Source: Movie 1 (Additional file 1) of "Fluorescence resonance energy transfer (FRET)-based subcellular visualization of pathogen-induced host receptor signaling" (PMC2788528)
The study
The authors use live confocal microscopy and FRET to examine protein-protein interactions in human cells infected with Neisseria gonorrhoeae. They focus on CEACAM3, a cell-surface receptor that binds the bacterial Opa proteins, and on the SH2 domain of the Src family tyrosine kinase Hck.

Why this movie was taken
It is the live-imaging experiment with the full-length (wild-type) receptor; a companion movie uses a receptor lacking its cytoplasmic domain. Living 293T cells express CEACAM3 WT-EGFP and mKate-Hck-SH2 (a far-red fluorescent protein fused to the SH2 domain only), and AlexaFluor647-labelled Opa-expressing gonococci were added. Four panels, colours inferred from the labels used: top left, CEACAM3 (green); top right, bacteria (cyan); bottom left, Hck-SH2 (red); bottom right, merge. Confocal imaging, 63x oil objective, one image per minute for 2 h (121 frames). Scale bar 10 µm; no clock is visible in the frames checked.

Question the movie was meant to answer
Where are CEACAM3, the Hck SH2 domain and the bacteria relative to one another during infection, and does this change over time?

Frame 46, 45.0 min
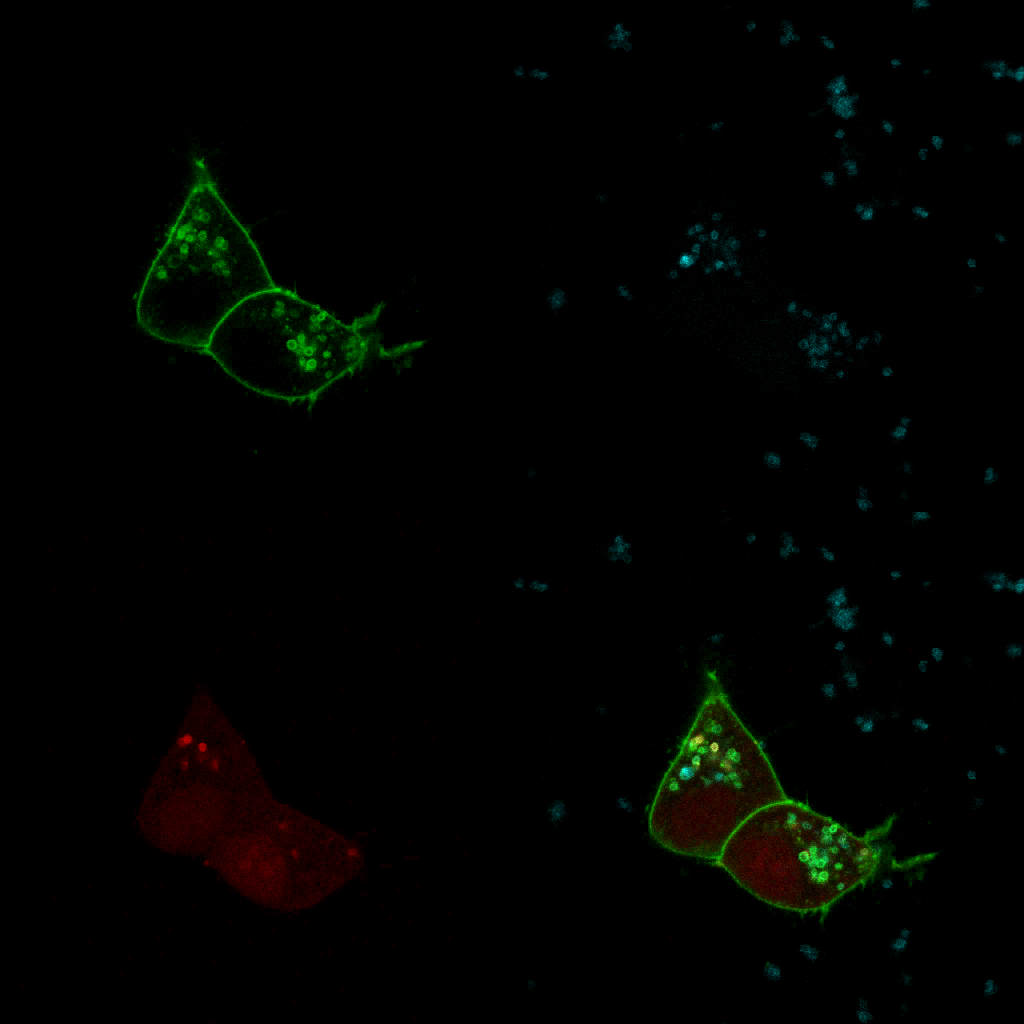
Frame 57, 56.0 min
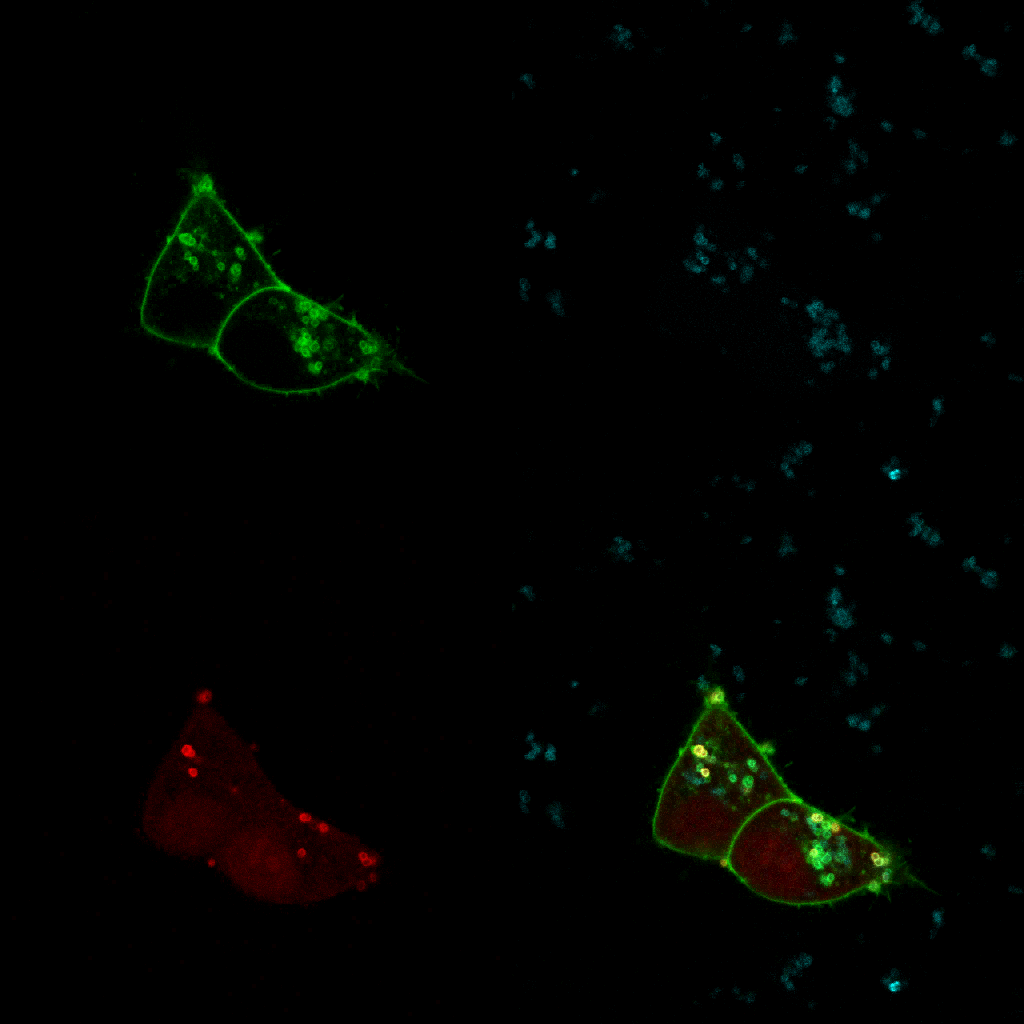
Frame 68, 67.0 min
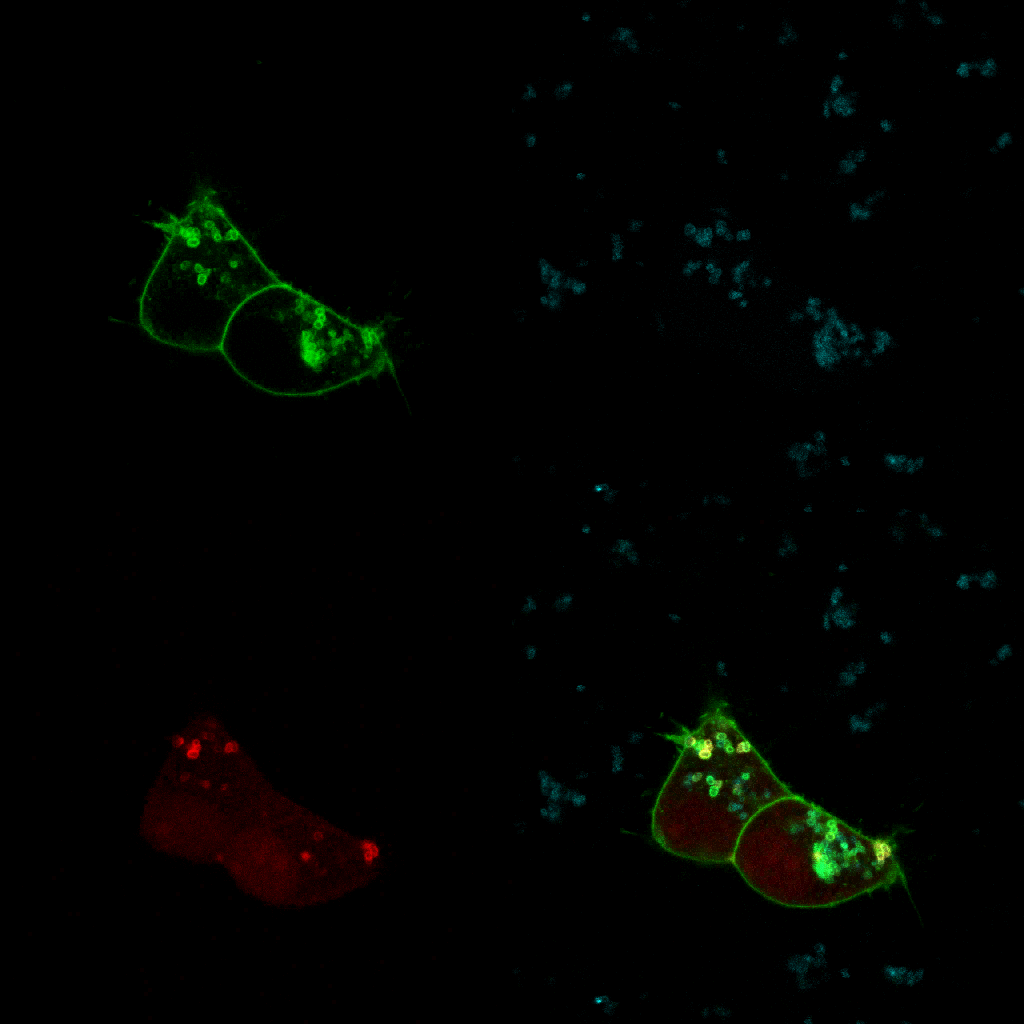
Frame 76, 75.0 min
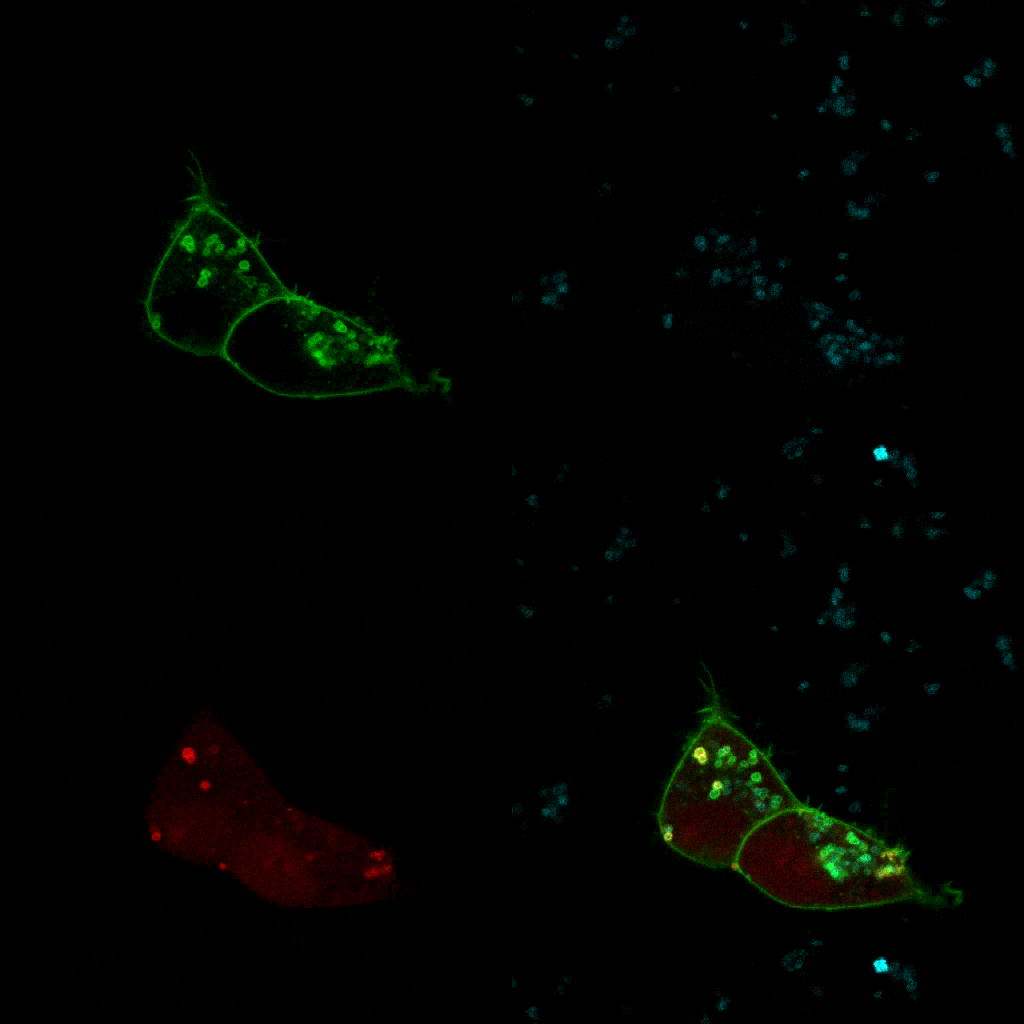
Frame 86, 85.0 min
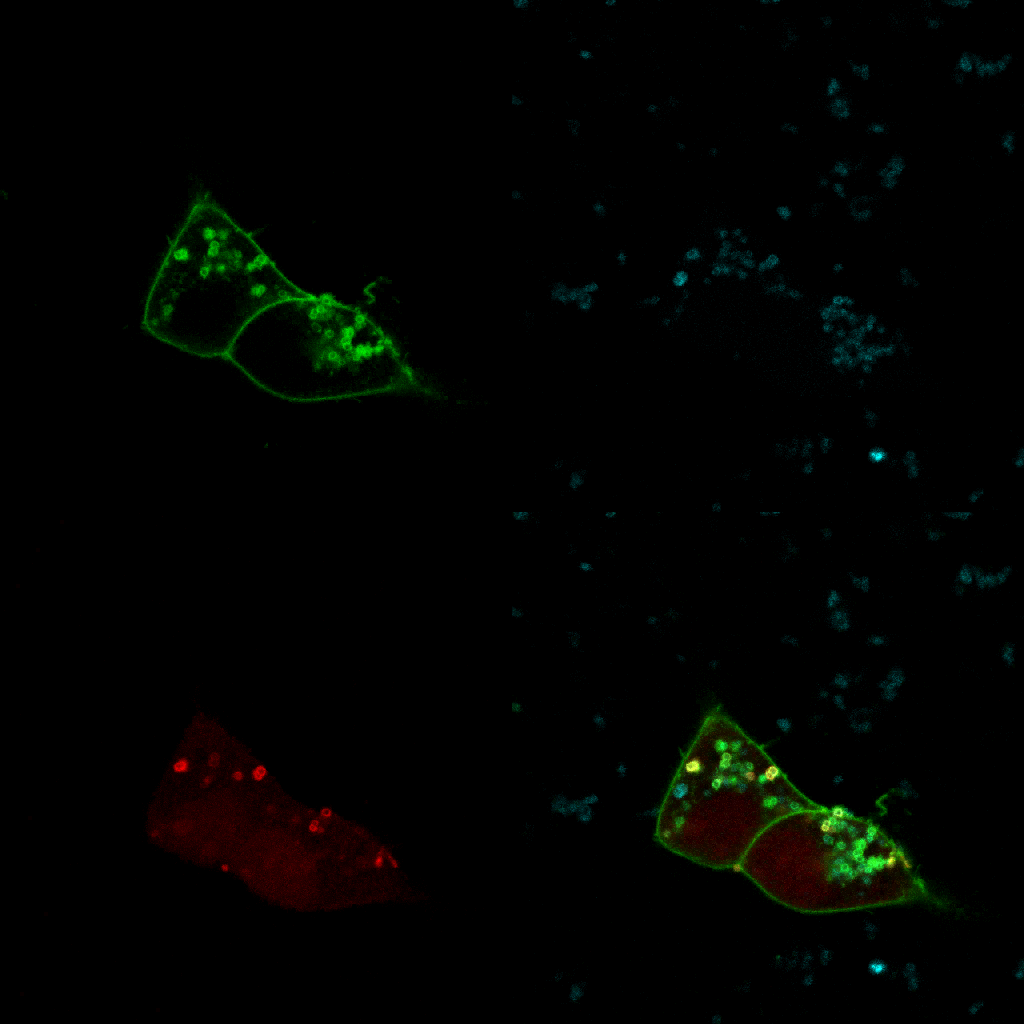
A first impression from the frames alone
An apparently old perinuclear compartment gains SH2 docking. Frames: a ring beside the nucleus brightens with Hck-SH2 over 53-56 min while its CEACAM3 changes much less, stays bright to about 72 min, then fades with receptor still there. Inference: if it is the same compartment, the receptor tail is phosphorylated (or rephosphorylated) after uptake, which a simple contact-then-shutdown sequence does not predict. An overlapping fresh bacterium from another plane is the main alternative.

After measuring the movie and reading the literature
Late signalling spot probably drifted into focus
In one bacterium-filled compartment beside a cell's nucleus, a signalling marker seems to switch on almost an hour into infection, but it was already faintly there about ten minutes earlier and its changing shape suggests that the compartment drifted through the microscope's focal plane, which this single-plane movie cannot prove.

What the claim needs most cannot be tested here: there is no z-stack and the bacteria are one colour. Everything below concerns one compartment in one cell of one movie.

When gonococci bind CEACAM3, its tail is phosphorylated and the Hck SH2 domain docks. The paper says SH2 leaves cell-associated bacteria within 5-10 min. The first reader saw a ring beside the lower nucleus gain SH2 at 53-56 min and inferred phosphorylation after uptake.

The brightening is real. Integrated SH2 rises from 736 at frame 53 to about 10,700 at frame 64 and falls to 1,815 at frame 76. Bleed-through, misregistration and duplicate frames are excluded. With a tailless receptor, SH2 enrichment is nearly absent: 0.7% of 268 spot-frames versus 46.5% of 507.

The description of an old ring switching on is not supported. A blurred SH2 spot is present from about frame 43, on the rim of an older ring in the four frames where that ring could be fitted. Its shape also differs. When the compartment's own bright rings are dimmed artificially to as little as 0.3, their fitted radius stays at 2.6 px or more in 144 of 144 fits; the real early spot measures 2.0-2.4 px in 14 of 14 frames up to 57. The hollow outline is clear only around frames 57-59 and 65-67, and a blob fits better in all nine frames from 68 to 76. Small disc, ring, smudge is what a shell gives when it crosses a thin optical section, so I favour axial drift of an already SH2-positive compartment, at about 60%.

Several measurements go against this. During the rise, receptor and bacterial signals at the site stay flat; overlapping rings may hide a change, but drift predicts some. Over frames 72-76 SH2 falls 66% and receptor only 20%, although all three signals fall together at 68-70. A ring model also beats a blob in 9 of 13 early frames, albeit as a flat disc, and the shape test cannot exclude a small SH2 patch that spread. A new bacterium from another plane (17%), true late docking (15%) and object swapping (8%) therefore remain.

Nine of 52 bright SH2 tracks start deep and brighten slowly, so such traces are not rare, but the other eight were not examined.

All four figures were opened; none shows this event. Nck SH2 was absent from perinuclear bacteria in the nearest study, while zebrafish phagosomes can regain a lipid reporter. What is left is a possible, untested, prolonged SH2 docking.

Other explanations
1. A newly entered SH2-positive bacterium from another plane. About 17%. FOR: bacteria with bright SH2 are at the right edge at f56-58. AGAINST: nothing crosses in this plane to the site, and a spot was there from about f43; the track begins about 47 px inside the cell edge. Separation from the best explanation needs z or two bacterial colours, untested.

2. True late docking or re-docking on an old compartment (the reader). About 15%. FOR: large SH2 rise with flat CEACAM3 and bacterial signal; SH2 falls faster than CEACAM3 at f72-76; the early spot lies on the rim of an old ring, so it could be a local patch that spread. AGAINST: pre-existing spot; early and late shapes do not match a dimmed ring; joint loss at f68-70.

3. Different objects swapping in a crowded cluster. About 8%. FOR: CEACAM3 pattern changes at f53-54 and f56-57 (correlation 0.84, versus 0.91-0.96 over f57-70), and the SH2 dip at f53 and f56. AGAINST: position stable to a few pixels.

4. Bleed-through, panel offset, duplicated frames: excluded.

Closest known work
Nearest: PMC3308951 (opened, passages). Same receptor and bacterium; the Nck1 SH2 domain was recruited on peripheral bacteria but not on perinuclear intracellular ones, read as transient. Differs: Nck, not Hck; no late gain in the passages read.

PMC2788528 (source, opened): same movie; SH2 leaves within 5-10 min; no late event.

PMC12444860 (opened, passages): about 12% of zebrafish neutrophil phagosomes regain a PIP3 reporter in pulses, attributed to re-opening and re-closing. Same idea of a late return; different reporter, cell and receptor.

PMC3386982 (opened, passages): CEACAM uptake and PI3K; nothing on late re-docking.

Left as new: only the untested possibility that one deep CEACAM3 compartment holds Hck-SH2 beyond 5-10 min. No such report was found in five searches.

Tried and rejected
- Simple hole index: noisy on the doublet, so replaced by a ring/blob fit, whose dAIC was itself ambiguous before f57; fitted radius, calibrated on dimmed real rings, was the usable measure. Limit: it excludes a dimmed uniform ring, not a partial patch.
- Earlier claim that the early spot lies off the old ring: narrowed to "on its rim" after measurement.
- CEACAM3 level as a reference: crowded rings hold it at 145-170.
- Two further ring controls at f67-68 were mis-centred and unused.
- Fixed-threshold SH2 counts: lower thresholds count noise in S2; replaced by a local ratio.
- Population count: 29 of 52 bright tracks begin at least 15 px inside the edge and 7 of 52 dip and return. Not used as evidence of late docking, since identities and focus are unchecked.

